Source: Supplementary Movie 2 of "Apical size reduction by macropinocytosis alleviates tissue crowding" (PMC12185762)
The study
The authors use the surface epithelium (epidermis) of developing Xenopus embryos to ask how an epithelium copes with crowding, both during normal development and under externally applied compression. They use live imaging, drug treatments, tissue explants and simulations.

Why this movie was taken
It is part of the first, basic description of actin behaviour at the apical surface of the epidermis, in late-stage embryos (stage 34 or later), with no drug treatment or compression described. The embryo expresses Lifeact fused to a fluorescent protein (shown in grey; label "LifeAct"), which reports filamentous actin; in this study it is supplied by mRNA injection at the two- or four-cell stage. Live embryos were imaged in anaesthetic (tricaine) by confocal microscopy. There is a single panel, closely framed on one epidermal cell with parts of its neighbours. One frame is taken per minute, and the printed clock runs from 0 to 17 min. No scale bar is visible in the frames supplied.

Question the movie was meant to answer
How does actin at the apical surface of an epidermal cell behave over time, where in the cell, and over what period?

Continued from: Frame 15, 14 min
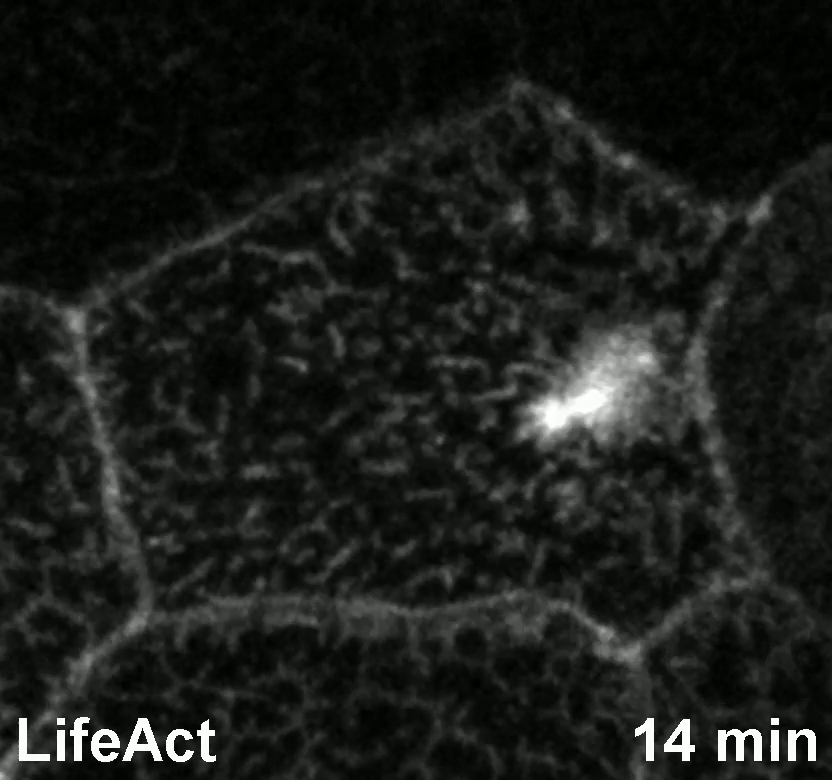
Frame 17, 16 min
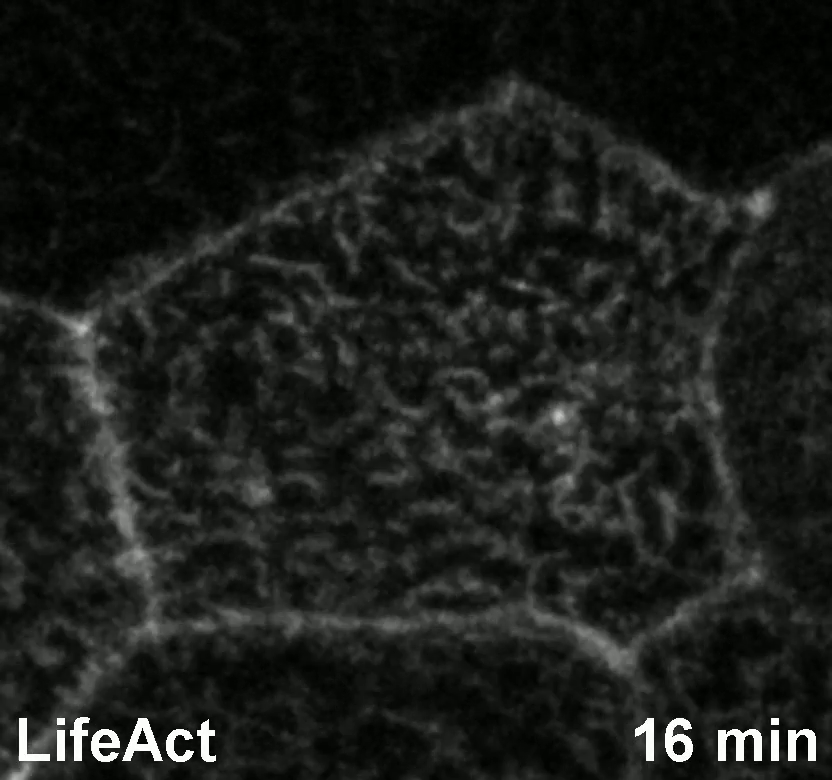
The cell completes disassembly of its F-actin ruffle and returns the site to ordinary medial cortex. By 15 min the dense remnant is gone, leaving dim tufts and a loose network reaching the weakly labelled junction; by 16 min that link has largely faded into the mesh. Sharp filaments cross the site at 15 min, so net depolymerisation, perhaps with cofilin-driven severing, seems likelier than the whole mass merely sinking out of plane, although an unlabelled vesicle could lie below. From the first compact spot to dispersal, the event lasted about 15 min.

The distant mesh is back to its starting signal by 16 min, so its depletion was reversible and tracked the life of the ring and focus. A small F-actin spot remains near the former medial remnant and condenses slightly by 16 min. It may be residue or the seed of another event.

The weakly labelled junction recoils partway outward and the lower junction straightens and shifts outward, consistent with local relaxation lagging F-actin loss. The far junction still moves slightly inward, and the apex remains about a quarter smaller than at the start, so it is not simply re-expanding. Blurring of the lower neighbour's mesh suggests a slight focus change, limiting finer comparison.

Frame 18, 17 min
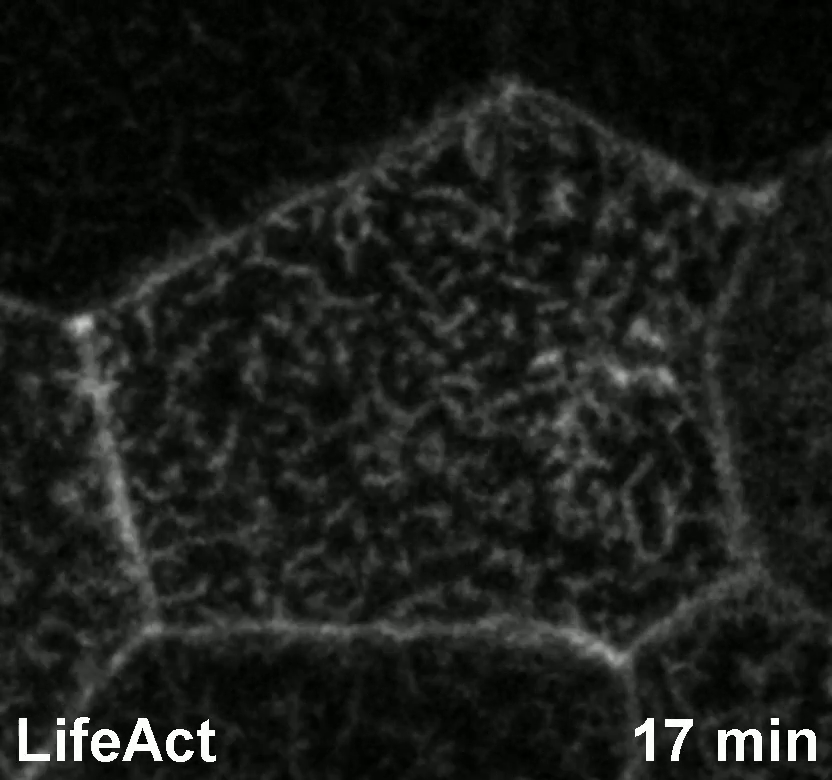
The cell is assembling small F-actin patches close to the site of the finished event. Within a minute several dense patches and short bundles appear toward the upper part of the weakly labelled junction, two of them linked by a strand, and brighter tufts trail below them. They are too scattered and dim to be a focus or ring, and a similar small spot at 5 min vanished, so a brief fluctuation of the recovering cortex is at least as likely as a new event. In a companion film of this epidermis lasting 150 min, no ring formed twice at the same site. The small spot at 16 min has gone from its place: it may have shifted or broken up.

The cell outline barely changes, and the weakly labelled junction keeps a shallow inward bend, so mechanical recovery looks incomplete. A U-shaped bundle near this junction persists while finer mesh around it rearranges, showing uneven filament stability.

Overall, the movie captures one full actin event of about 15 min, very probably a circular ruffle that closed as a macropinocytic cup, with local junctional pulling and a smaller apex. It cannot establish a repeat period or show uptake directly.

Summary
Each epidermal cell carries a junctional F-actin belt and a thin, constantly rearranging medial mesh. This cell began with a compact medial spot (0 min), which grew into an aster by 5 min and dispersed by 7 min into a broken ring. The ring widened by about 12% to enclose about a fifth of the apex (8 min), then sealed and narrowed (9 min), shut (10–11 min), compacted (12 min), shifted without losing area (13 min) and was dismantled (14–16 min). Scattered patches appeared nearby at 17 min.

This is very probably a circular ruffle closing as a macropinocytic cup. In companion films of this epidermis, similar rings are followed by dextran-filled vesicles, and active myosin II marks a ring and outlasts its actin. In this movie membrane height, fluid uptake and myosin were not imaged.

While the ring and focus lasted, the cell's distant mesh fell to about half its signal and then recovered, with much smaller changes next door. The nearest, weakly labelled junction bowed toward the focus and partly recoiled. Apical area fell by roughly a fifth to a quarter, mostly between 8 and 12 min, and had barely recovered by 17 min. Tilt or curvature could account for some of this.

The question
Apical actin behaves as a strong, transient event superimposed on a dynamic mesh: spot, aster, expanding ring, closing ring, solid focus, dispersal. It is off-centre, nearest one junction, and occupies part of the apex, while the junctional belt stays continuous. It lasts about 15 min from the first frame, with ring growth and closure at 7–11 min; the densest phase lasts about 5 min.

The movie answers place and sequence clearly for this cell, but period only partly. Onset precedes or coincides with the first frame, and the patches at 17 min do not establish a second event. Companion films show isolated rings in many cells at different times and no recurring site over 150 min, so a regular rhythm is not supported.

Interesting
1. The apex stays smaller after the F-actin disperses (8, 12 and 17 min). The area lost is close to the area the ring enclosed, so swallowing apical membrane might shrink a crowded cell's surface. The shrinkage is fairly likely; this cause is a guess. A membrane marker in three dimensions, with labelled fluid, would test it.

2. The ring expands, reverses and closes (7, 8, 9 and 11 min). Myosin II is active in a companion ring, yet in other cells rings close without it (PMC5481797, PMC7616836). The sequence is clear, the engine uncertain. Imaging at intervals of a few seconds with acute inhibition of myosin or Arp2/3 would separate pulling from polymerisation.

3. The distant mesh dims as the ring grows and returns as the focus dissolves (7, 11 and 16 min). The ring may compete for a limited actin supply, as networks do in vitro (PMC6586355), or capture Lifeact. The dimming is clear, its cause is not. Repeating this with a different actin label and monomer measurements would decide.

